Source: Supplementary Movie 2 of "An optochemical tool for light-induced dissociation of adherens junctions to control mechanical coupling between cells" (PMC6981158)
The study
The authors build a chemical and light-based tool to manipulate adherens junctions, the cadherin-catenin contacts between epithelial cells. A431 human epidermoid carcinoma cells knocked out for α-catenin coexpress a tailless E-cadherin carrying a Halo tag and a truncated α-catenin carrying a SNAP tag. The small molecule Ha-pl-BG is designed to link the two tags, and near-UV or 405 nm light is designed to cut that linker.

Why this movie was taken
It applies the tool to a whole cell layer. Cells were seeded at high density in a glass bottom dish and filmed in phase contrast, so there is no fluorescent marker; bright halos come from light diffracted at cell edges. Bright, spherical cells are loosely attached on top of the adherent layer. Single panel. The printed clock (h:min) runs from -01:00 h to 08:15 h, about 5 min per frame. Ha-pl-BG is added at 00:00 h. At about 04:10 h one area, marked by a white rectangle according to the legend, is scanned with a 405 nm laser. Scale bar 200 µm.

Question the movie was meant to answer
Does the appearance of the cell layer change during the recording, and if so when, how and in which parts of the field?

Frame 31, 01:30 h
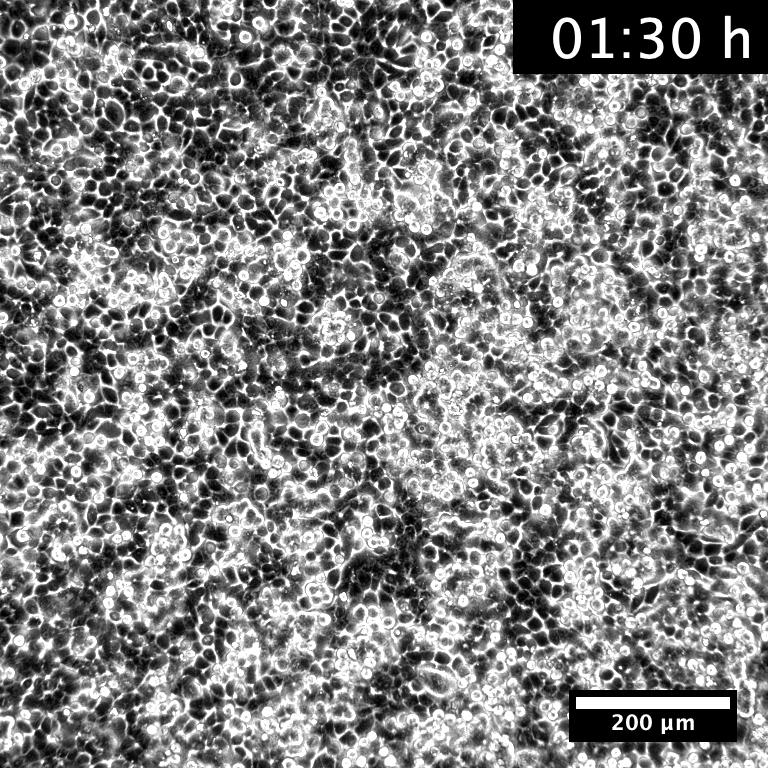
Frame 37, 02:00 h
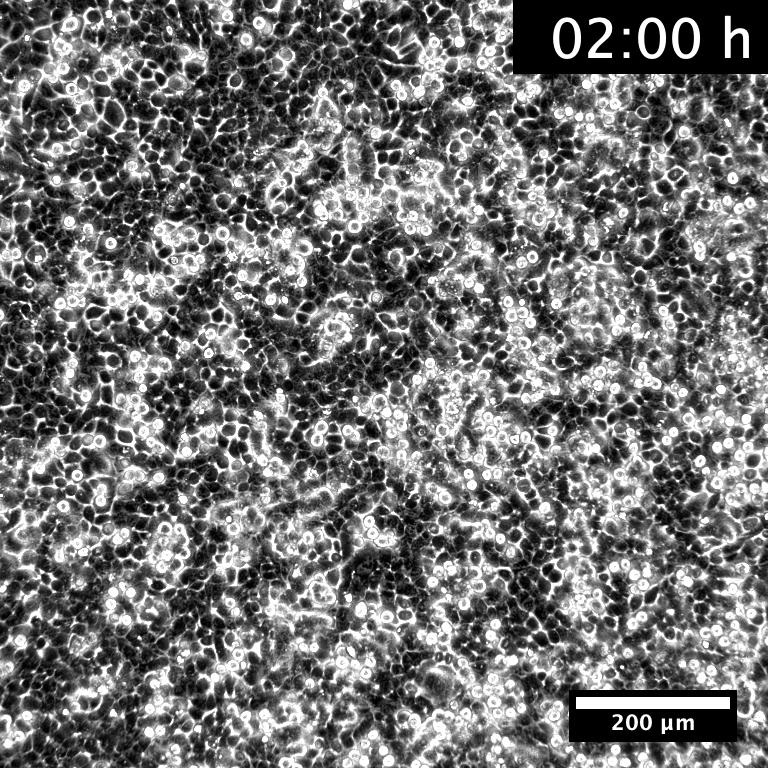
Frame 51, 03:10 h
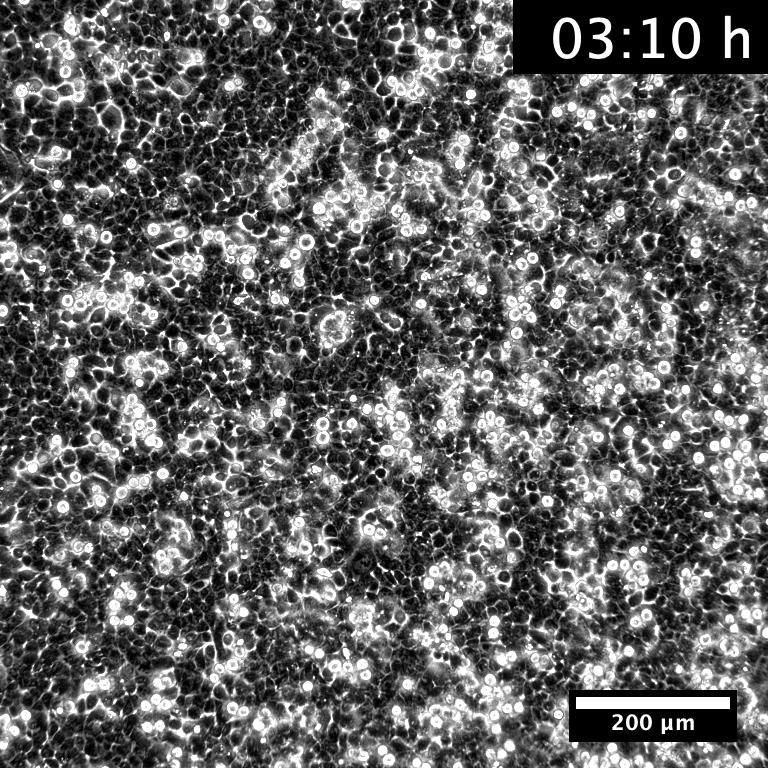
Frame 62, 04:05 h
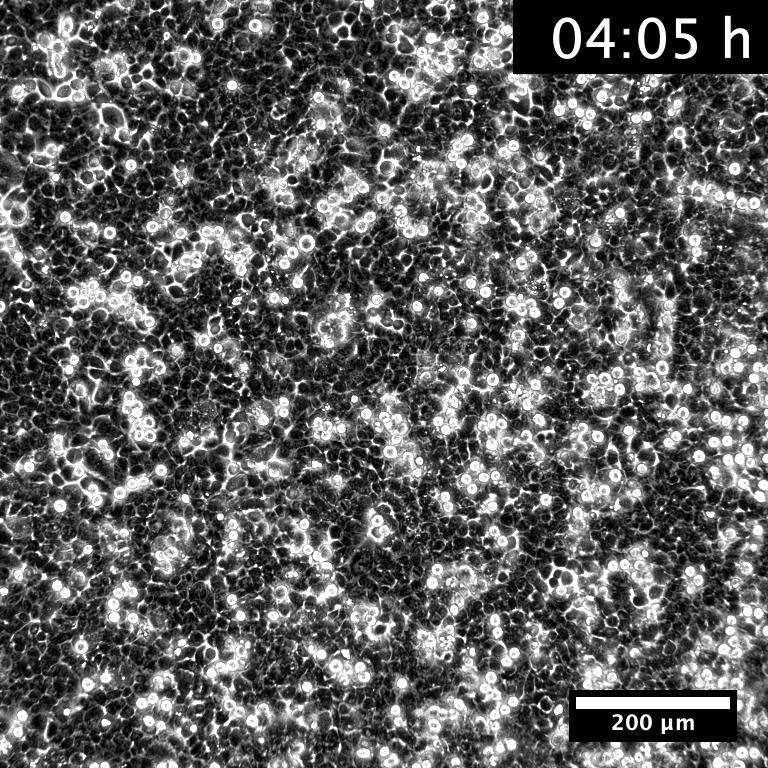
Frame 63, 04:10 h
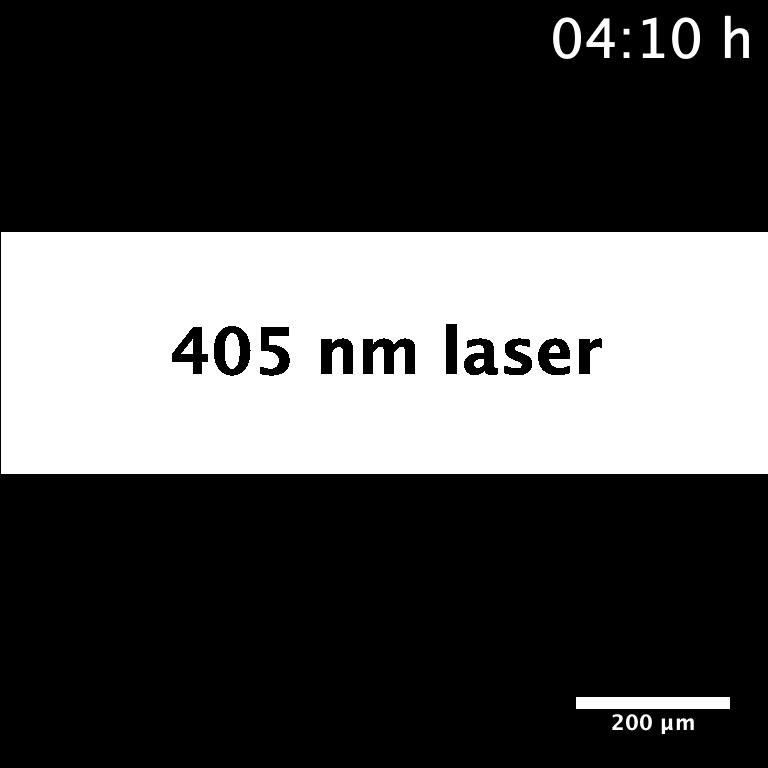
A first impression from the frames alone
Overlying cells compact into rosettes; the one inside the band loosens after light while one just outside keeps its ring form. After linker, a loose heap left of centre shrinks into a compact flower-like structure with a shared outline, visible until 04:05 h. At 04:15 h the same place holds a loose group of separate bright bodies. A ring-like aggregate a short way below the lit edge is still a ring at 04:15 h and for about two hours after. The notes treat clusters only in bulk. This pair suggests that the same bridge reversibly compacts cells that have little contact with the dish, so cohesion does not need the flat, spread state. A ring with a clear centre might even be an early lumen or dome, which is a guess.

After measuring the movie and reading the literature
One cell clump tightens; its light reversal is untested
After the linker was added, one clump of cells lying on top of the layer (1 of 1 followed) drew together into a rounder body, but whether light undid this is untested, because the clump cannot be followed across the light step and the "ring" used as its unlit control was not a stable ring.

The tests this claim needs failed or cannot be run: the clump cannot be tracked across the light step, the unlit ring is not a stable ring, and there is no mock scan, z-stack or time-matched untreated clump.

These cells lack α-catenin, stick poorly to one another, and leave round cells on top of a crowded sheet. The first reader paired a "flower" in the lit band, thought to tighten with linker and loosen with light, with a "ring" outside it.

The tightening is seen, in 1 of 1 clump followed. Separate round cells lie at its position before linker; by 02:10-02:40 h they form a body with a shared edge. Bright area falls about threefold between 01:05 and 02:40 h, partly because the background darkens. The outline becomes less regular again before any light. That the linker caused the change is inferred.

The reversal is untested. Loose bright bodies lie near the same place afterwards, but the match across the step is at wrong-place level. That score is imperfect, since it also misses a landmark cell visible in both frames. The band brightens by half and would bury a clump. The ring changes across the step and over the next 70 minutes. Of five unlit clumps enlarged by eye, two clearly opened, one was ambiguous and two did not loosen, one of those becoming a tight group. So the reader's refuting condition is only partly met.

Some measurements favour a light effect: inside aggregates keep less of their pattern than outside ones (0.38, n=41, against 0.50, n=68) and lose more contrast (26 against 11). Brightening alone could produce both, so the effect is neither shown nor excluded.

The clock is a second problem. Unlit parts differ across the step as much as frames normally 85-140 minutes apart, though 10 minutes are printed; Movie 7 behaves similarly. Elapsed time or disturbance would both do this; linker addition causes a smaller break. The scan duration was not found.

Clusters do occur without linker: untreated Movie 6 shows petal-like groups by eye. Automatic scores missed these and, at face value, gave more clustering with linker, so no comparison of amounts is made. A lumen is not supported.

The source describes bulk compaction and reversal. Switchable compaction of detached aggregates is already shown with opto-E-cadherin. What remains is one suggestive clump. A timed, short light pulse on membrane-labelled clumps in z, beside mock-scanned clumps, would decide.

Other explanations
A. Linker reversibly compacts overlying clumps (about 12% that both halves are true of this object). For: rounder outline after linker, loose bodies after light, the in/out difference. Against: n=1, no identity across light, outline already less regular before light, inside surround brightened.
B. The flower is a clump being extruded, reintegrated or partly dying (about 25%, compatible with the main account): small refractile specks around it; no death marker.
C. Lumen or dome in the ring (under 3%): membership changes and the dark centre is a gap beneath an arched edge.
D. Focus or display change at the step: sharpness barely changes (Laplacian SD bottom 18.6 to 17.7, top 18.4 to 18.5), and shifting does not restore correlation; unlikely alone.
E. Handling or flow instead of elapsed time: open. Linker addition also breaks correlation (12-14: 0.46, about 4-6 frames of ordinary change), so handling can do some of this. The unlit means jump 4.1-7.9 grey levels, about 11-19 frames of later drift. The two causes cannot be separated.

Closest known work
Nearest: PMC10562482 (opto-E-cadherin, opened). Blue light switches cadherin adhesion; suspended cells aggregate in the dark and revert in light, and spheroids are compact in the dark and loose under light. Same: switchable compaction without a dish, quantified. Different: calcium site rather than a cadherin-α-catenin bridge, other cell lines. Left as new here: at most one clump on top of an A431 layer tightening after Ha-pl-BG.
PMC6981158 (source, opened): bulk compaction and reversal of the layer; no single clump found.
PMC3374811 (opened): α-catenin depletion dissociates Xenopus blastula cells; not light controlled.
PMC11463967 (abstract only): cadherin-dependent aggregation of nephron progenitors.

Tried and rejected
Clustering scores for Movies 5 and 6 failed their positive control: they did not register petal clusters visible in Movie 6. Taken at face value they run against my by-eye comparison: at frame 1 neighbour ratios are 1.25 (linker) and 0.89 (untreated), area-weighted object size 320 and 156 px, and the ring detector 0.70 and 0.55. I rely on neither direction; only the presence of untreated clusters is used.
The local match score can miss persistence: a large landmark cell (362,562) visible by eye in both f62 and f64 scores only 0.32. Low single-object scores therefore mean "not trackable by this test", not "gone".
Fixed-threshold area is confounded by background. Global shift rejected as the cause of the break. Lumen rejected on form.

